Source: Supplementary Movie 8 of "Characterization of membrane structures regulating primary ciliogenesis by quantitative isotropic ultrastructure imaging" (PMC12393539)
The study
The authors use volume electron microscopy and super-resolution light microscopy to examine how membranes are organised at the mother centriole in early primary cilium assembly.

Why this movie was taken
Electron microscopy gives only fixed snapshots, so a living human RPE1 cell was followed after serum starvation, which induces cilia. It expresses SMOM2-GFP (green), a Smoothened variant that labels ciliary membranes, including those present before the axoneme grows, and SNAP-CEP83 (magenta, SNAP-Cell 647-SiR dye), a distal appendage protein marking the mother centriole. The colour assignment is inferred from the description. Panels, left to right: green, magenta, merge. Frames are SIM2 maximum projections of z-stacks around the basal body, 10 min apart; the clock (h:min) runs 00:00 to 02:30. Whether 00:00 is the start of starvation is not stated. The centriole may change orientation. Scale bar 500 nm.

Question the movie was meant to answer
How is SMOM2-GFP-labelled membrane arranged relative to the distal appendages over time after serum starvation?

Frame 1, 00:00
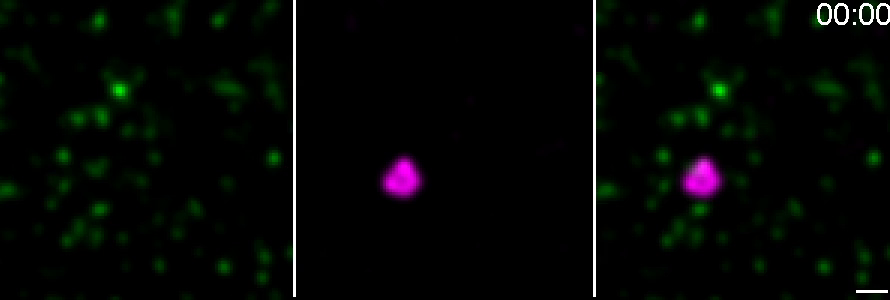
The RPE1 cell still carries its SMOM2 mainly on scattered membranes, and its mother centriole has no obvious ciliary membrane yet. CEP83 sits at the base of the distal appendages, nine blades around the centriole's distal end. From other work, these blades capture small vesicles, which fuse into a larger ciliary vesicle capping the centriole. CP110 is then removed, and the axoneme grows into that membrane, which becomes the ciliary sheath. Serum starvation pushes cells out of the cycle and permits this program. SMOM2, an active Smoothened that accumulates in ciliary membrane, should reveal that membrane before any axoneme exists, so the experiment asks when and where it gathers relative to the appendages.

Here CEP83 marks a single compact site about 0.6 µm across with a slightly dimmer middle, perhaps the appendage ring seen partly end-on. SMOM2 lies in many separate puncta, probably transport vesicles or endosomes, and the brightest is roughly 1.4 µm from the centriole. Only a faint SMOM2 patch overlaps one edge of CEP83. It could be a few docked vesicles, or a carrier passing above or below, since the projection collapses depth. This looks like a stage before substantial membrane accumulation, although a small docked membrane cannot be excluded.

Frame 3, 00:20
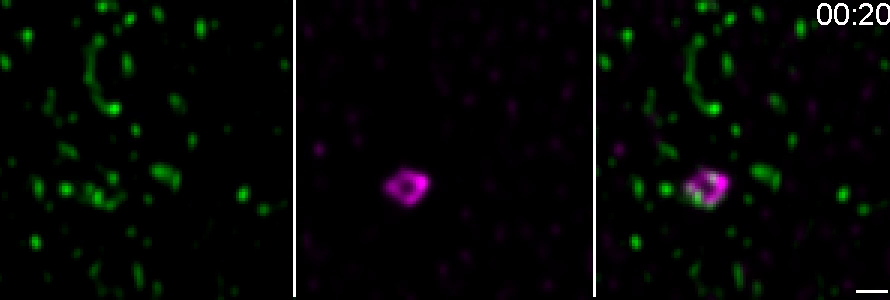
The mother centriole now appears to be gathering SMOM2 membrane at its distal appendages. By 00:10 SMOM2 was brightest against one side of the CEP83 ring, with weaker patches elsewhere along it. At 00:20 several patches still follow the rim, including a short arc along one edge, while the ring's centre stays mostly empty. Signal at the ring in both time points makes a single passing carrier less likely, though 10 min sampling cannot show whether the same membranes stayed. This patchy pattern fits small vesicles or short tubules held at different blades, probably before they fuse into one cap over the centriole. The shift from one dominant patch to several could reflect exchange, spreading or centriole tilt.

CEP83 now shows a clear hollow ring, which supports the earlier end-on reading. About 1.2 µm away, SMOM2 marks a curved tubule over 1 µm long, perhaps a recycling endosome; nothing yet shows it delivering membrane to the centriole.

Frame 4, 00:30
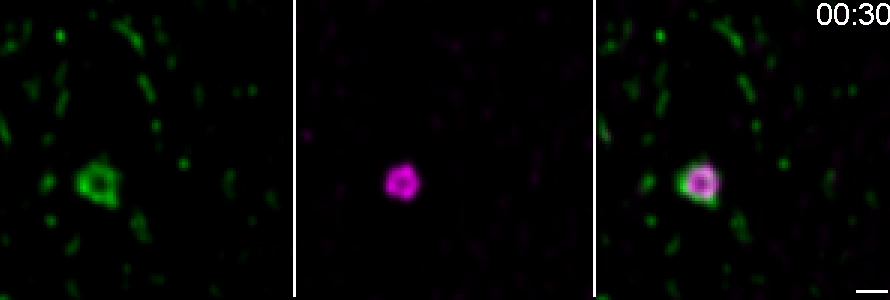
The mother centriole has gone from holding separate SMOM2 patches to wearing a nearly continuous membrane ring, the largest reorganisation so far. SMOM2 now follows the whole CEP83 ring and is about 0.7 µm across against roughly 0.55 µm for CEP83, with a dim centre. Reaching outside CEP83 is expected of membrane held by the blades, since CEP83 marks their roots and the blades extend farther out to the membrane-docking site (PMC5964178); the extra width toward one side may be membrane not yet drawn in, or tilt.

Membrane held at neighbouring blades has probably fused sideways into a ring-like vesicle. Electron microscopy from the same study shows both a C-shaped and a complete toroidal vesicle seated on the appendages of other RPE1 cells, so a single ring is plausible, although closely packed vesicles would look similar here. In other work EHD1 is needed for ciliary vesicle assembly, possibly by reshaping docked vesicles or recruiting SNAP29 (PMC6347608).

The hole suggests that membrane can encircle the distal end before covering it, so the direct step from patches to cap I suggested earlier may be too simple. A domed cap viewed end-on could also look brighter at its rim.

The long tubule is no longer recognisable and nearby puncta look sparser, but no delivery was captured.

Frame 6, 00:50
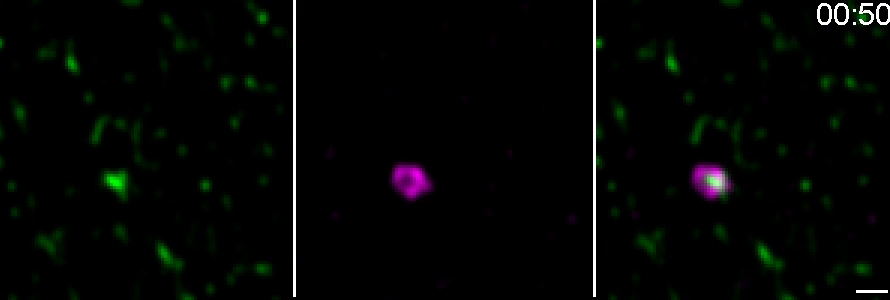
The membrane at the mother centriole has changed from an even ring into a body concentrated on one side. By 00:40 SMOM2 is brightest in a spot about 0.3 µm across on one side of CEP83, with one short arm reaching outward, but dimmer SMOM2 still lies over much of the remaining appendage region, so the ring has been largely rather than wholly lost. At 00:50 SMOM2 forms a wedge roughly 0.4 µm wide over one flank of the CEP83 ring, overlapping its hole only partly and leaving the opposite appendages nearly bare.

The ring membrane may have gathered to one side as an early ciliary vesicle, or part of it may have left: summed SMOM2 signal at the centriole drops by about 40% while nearby puncta do not dim. That drop is only suggestive, because a maximum projection undercounts stacked membrane. Tilt may contribute at 00:40, when CEP83 looks two-lobed, but CEP83 is an open ring again at 00:50, so tilt alone poorly explains the one-sided arrangement.

The arm could be a carrier joining or leaving, or a tubule drawn out from the vesicle. In other starved RPE1 cells such tubules connect the ciliary vesicle to the plasma membrane (PMC6347608), and a toroidal vesicle in this study's electron microscopy carries a long one. No elongating ciliary sheath is visible yet.

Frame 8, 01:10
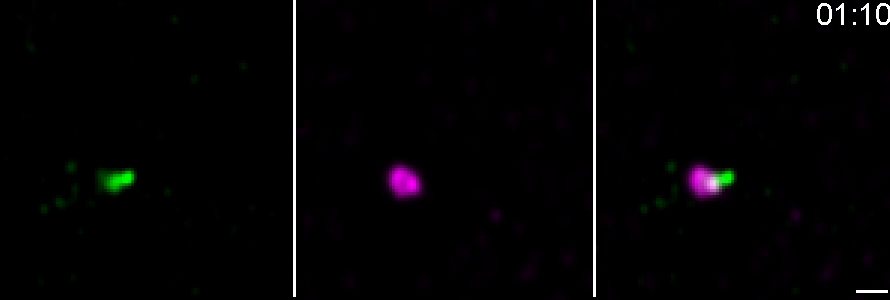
The mother centriole now carries a compact SMOM2 membrane that projects beyond its distal appendages, the first sign in this movie of a possible growing ciliary sheath. At 01:00 SMOM2 was a round spot about 0.3 µm across, lying over the off-centre hole of the CEP83 ring. That placement favours a ciliary vesicle over the centriole's distal end and weakens the idea that membrane was simply detaching. By 01:10 SMOM2 forms a rod about 0.5 µm long, with one end over CEP83 and the other reaching roughly 0.2 µm past it.

An axoneme may be starting to push into this membrane, but no axonemal marker is present, and a membrane tubule or newly docked carrier would look similar. CEP83 has also lost its clear hole, so the centriole probably tilted; a short sheath seen end-on at 01:00 may now lie sideways, exaggerating growth.

Surrounding SMOM2 puncta look much fainter. Membrane may be concentrating at the centriole, although display scaling to its bright signal could contribute.

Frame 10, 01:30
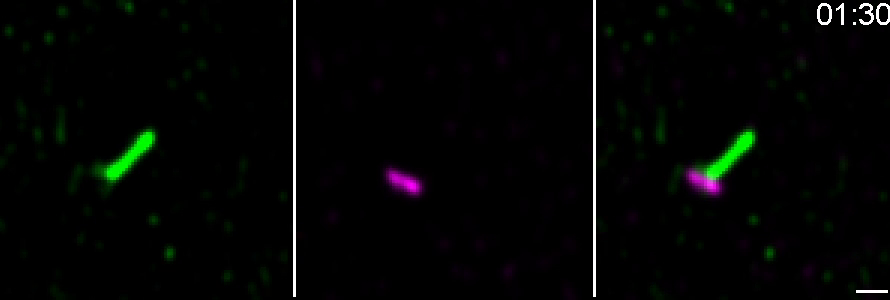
The mother centriole now bears a short, straight SMOM2-labelled shaft, most likely an early primary cilium whose axoneme is extending inside its membrane. The SMOM2 rod lengthens from about 0.55 µm at 01:10 to 0.8 µm at 01:20 and 1.1 µm at 01:30, while its width stays near 0.25 µm. One end remains at CEP83, and the shaft stands roughly perpendicular to the appendage plane, as expected for a sheath leaving the distal end. This persistence makes a passing carrier unlikely, although the axoneme itself is unlabelled.

CEP83 narrows from an oval to a bar, so the centriole is turning side-on. That rotation reveals hidden length, and real elongation is probably slower than the measurements suggest.

Faint SMOM2 extensions flank the base at 01:30, perhaps a nascent ciliary pocket or tubules still joined to the sheath. Surrounding puncta are visible again, so my suggestion that SMOM2 membrane had been drawn from them into the centriole is not supported.

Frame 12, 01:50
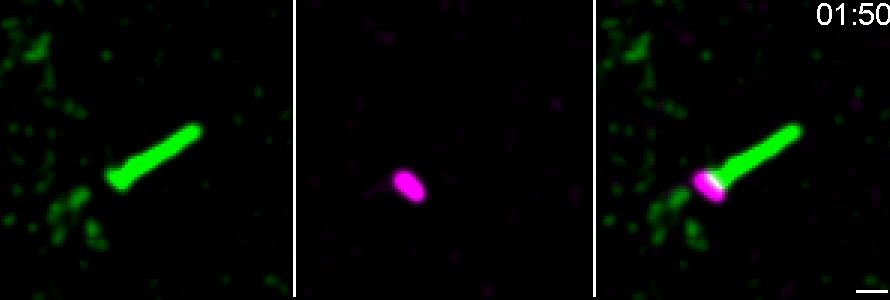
The primary cilium is now clearly elongating. Its SMOM2 sheath grows from about 1.1 µm at 01:30 to 1.3 µm at 01:40 and 1.7 µm at 01:50, with one end staying at CEP83. CEP83 remains a short oval across the shaft's base and, if anything, thickens. Further turning side-on therefore no longer explains the gain well, so most of it is probably real growth, about 0.03 µm per minute. The unlabelled axoneme is presumably adding tubulin at its tip, which in other work arrives partly by intraflagellar transport, while new membrane must keep pace.

The sheath widens at its base to about 0.4 µm, covering the distal face of the appendages. This may be membrane spreading over the blades or an early ciliary pocket, though the brighter signal exaggerates width.

SMOM2 compartments also gather on the proximal side of CEP83: a vesicle about 0.3 µm across at 01:40, then several short tubules at 01:50. They could be recycling endosomes supplying the cilium, but no fusion is seen.

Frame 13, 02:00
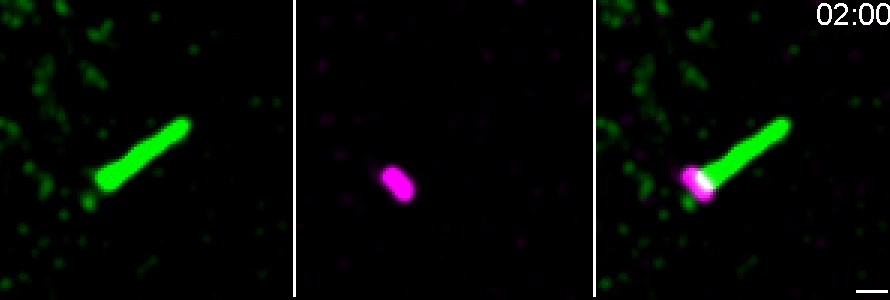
The primary cilium barely lengthens over this interval, so its fast elongation has slowed, at least in projection. The SMOM2 sheath measures about 1.7 µm at both times, any gain being within measurement error. CEP83 keeps the same bar shape and thickness, so the centriole shows no obvious turn, although tilt of the shaft out of the plane could still hide some growth. Axoneme extension may be uneven, or tubulin and membrane delivery may briefly limit it; one 10 min interval cannot show a lasting stop.

The whole cilium shifts about 0.2 µm together with CEP83, showing that sheath and centriole remain attached as one unit. The sheath's base stays flared to about 0.4 µm, covering most of the distal face of the appendages and leaving only their outermost ends bare. That the flare persists favours a lasting basal arrangement, such as membrane spread over the blades or an early ciliary pocket, though the bright signal still exaggerates its width.

The proximal tubules have dispersed, leaving one vesicle about 0.2 µm across beside CEP83. They may have moved away or fused; neither was captured.

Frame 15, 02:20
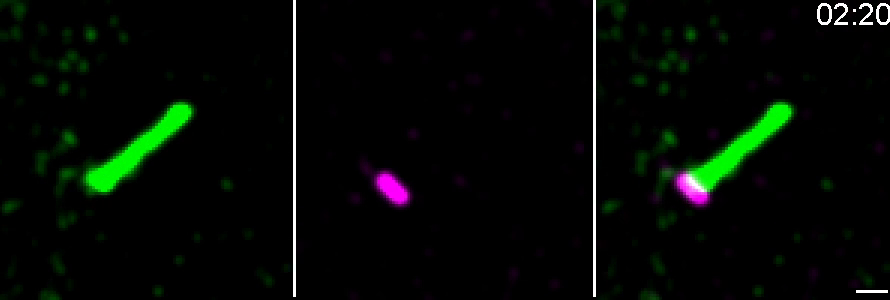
The primary cilium looks unchanged in length at 02:10, then longer at 02:20, so the slowdown around 02:00 was not the end of growth. The SMOM2 sheath stays at about 1.75 µm through 02:10 and reaches about 2.0 µm at 02:20, and the distance from CEP83 to the tip increases by about 0.3 µm. CEP83 remains a bar of similar size, giving no clear sign that the centriole turned, so some real growth in this interval is likely. The sheath is also brighter and wider at 02:20, which adds a little apparent length, and a modest shaft tilt at 02:10 could have hidden growth. A true pause and burst, perhaps from uneven tubulin or membrane supply, therefore cannot be told from slow continuous extension.

The sheath's tip, tapered at 02:10, is blunt and about 0.3 µm wide at 02:20. SMOM2 may be collecting there, but one time point cannot establish this. The base keeps its flare of about 0.4 µm.

The vesicle beside CEP83 is replaced at 02:10 by a small stub touching the sheath's base, and at 02:20 neither is distinguishable. That sequence fits fusion with the base, although the vesicle could have moved away. At 02:10 a larger branched SMOM2 cluster also appears about 0.7 µm from CEP83 and is much dimmer by 02:20, so membranes here turn over within one sampling interval.

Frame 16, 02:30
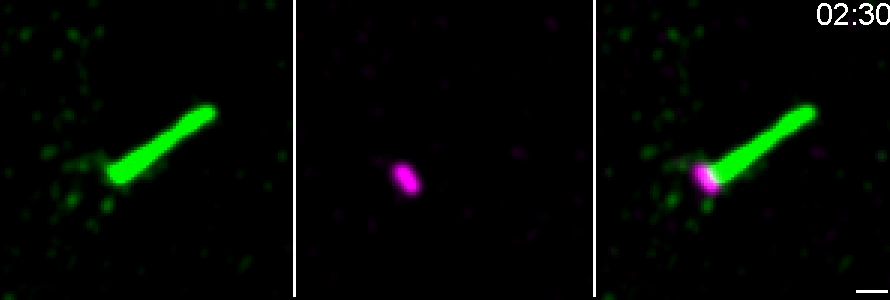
The primary cilium holds its length at about 2.0 µm, with no measurable gain since 02:20. Over the past half hour it has grown far more slowly than between 01:30 and 01:50, by about 0.3 µm in all. Nearly all of that appeared in one interval, but modest tilt could make slow, steady growth look stepwise. CEP83 and the SMOM2 sheath move together by roughly 0.3 µm and turn in the same direction by several degrees. The sheath stays nearly perpendicular to the appendages, as expected if axoneme and centriole form one rigid unit being moved by the cell or its cytoskeleton.

The sheath's tip is slightly slimmer, which gives no support to my suggestion that SMOM2 was collecting there. Its base remains wide against CEP83's distal face. Faint SMOM2 membrane now extends beside CEP83, with two vesicles on the proximal side; these may be recycling carriers or pocket-associated tubules, but no fusion is seen.

Over the movie, SMOM2 membrane goes from patches at the appendages, through a brief ring and a compact body, to a sheath anchored at CEP83.

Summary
In a starved RPE1 cell, the mother centriole gathers membrane at its distal appendages and remodels it into a ciliary sheath. From other work, docked vesicles fuse into a ciliary vesicle, CP110 leaves, and the axoneme extends into that membrane. At 00:00, SMOM2 was mostly in scattered puncta, with only faint overlap at CEP83. By 00:10–00:20, SMOM2 patches lay along the CEP83 ring, and at 00:30 a nearly continuous SMOM2 ring, about 0.7 µm across, surrounded it. By 00:40–00:50 most SMOM2 had concentrated on one side, with dim membrane still spread over the appendages at 00:40; at 01:00 it was a compact spot over the CEP83 ring's hole, probably a ciliary vesicle. A rod projected past CEP83 at 01:10 and reached about 1.1 µm by 01:30, although the centriole's turn side-on exaggerated that gain. The sheath then lengthened to about 1.7 µm by 01:50 and grew more slowly to about 2.0 µm by 02:20–02:30. Its base stayed at CEP83 throughout and was flared to about 0.4 µm from 01:40 onward. The axoneme was unlabelled, so its growth is inferred.

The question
The movie answers this partly. It clearly shows the overall sequence in one cell: SMOM2 membrane lies in patches along the appendages (00:10–00:20), forms a ring around CEP83 (00:30), becomes one-sided and then compact (00:40–01:00), then extends as a sheath from their distal side (01:10–02:30). The 00:30 ring and the side-on cilium from 01:30 onward are the strongest evidence. How one arrangement becomes the next is not resolved. Sampling at 10 min misses fusion and exchange, projection hides depth, and tilt confounds 00:40 and 01:10. The ring could be one toroidal vesicle, as seen in this study's electron microscopy of another RPE1 cell, or packed vesicles or a cap seen end-on. CEP83 marks the blade roots, so contact with the blade tips is not shown. The start of axoneme growth cannot be timed.

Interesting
1. The membrane ring was largely lost within 10 min, giving way to a one-sided body, and the summed SMOM2 signal at the centriole fell by about 40%. It may be a short-lived toroidal intermediate that closes into the ciliary vesicle, with some membrane leaving, perhaps through a tubule; in other RPE1 cells tubules link the ciliary vesicle to the plasma membrane (PMC6347608). Confidence is moderate for the ring and low for closure or loss, because projection undercounts stacked membrane. Faster 3D imaging with correlative electron microscopy, with and without EHD1, would test this.

2. Sheath growth slowed: about 0.03 µm per minute from 01:30 to 01:50, then about 0.01 µm per minute on average to 02:30. Nearly all of the later gain appeared between 02:10 and 02:20, so tubulin or membrane supply may limit growth intermittently. Confidence is moderate for the slowing and low for the pause and burst, because steady growth with about 20° of shaft tilt would look similar. Measuring 3D length with axonemal tubulin and IFT markers in many cells would test it.

3. SMOM2 vesicles, tubules and clusters recurred around the proximal side of CEP83 from 01:40, and a basal stub replaced one vesicle at 02:10. They may deliver or retrieve membrane at the base, or be unrelated endosomes. Confidence is low. Rapid imaging with RAB8 or RAB11, plus photoactivation of the vesicles, could show whether their SMOM2 enters the cilium.

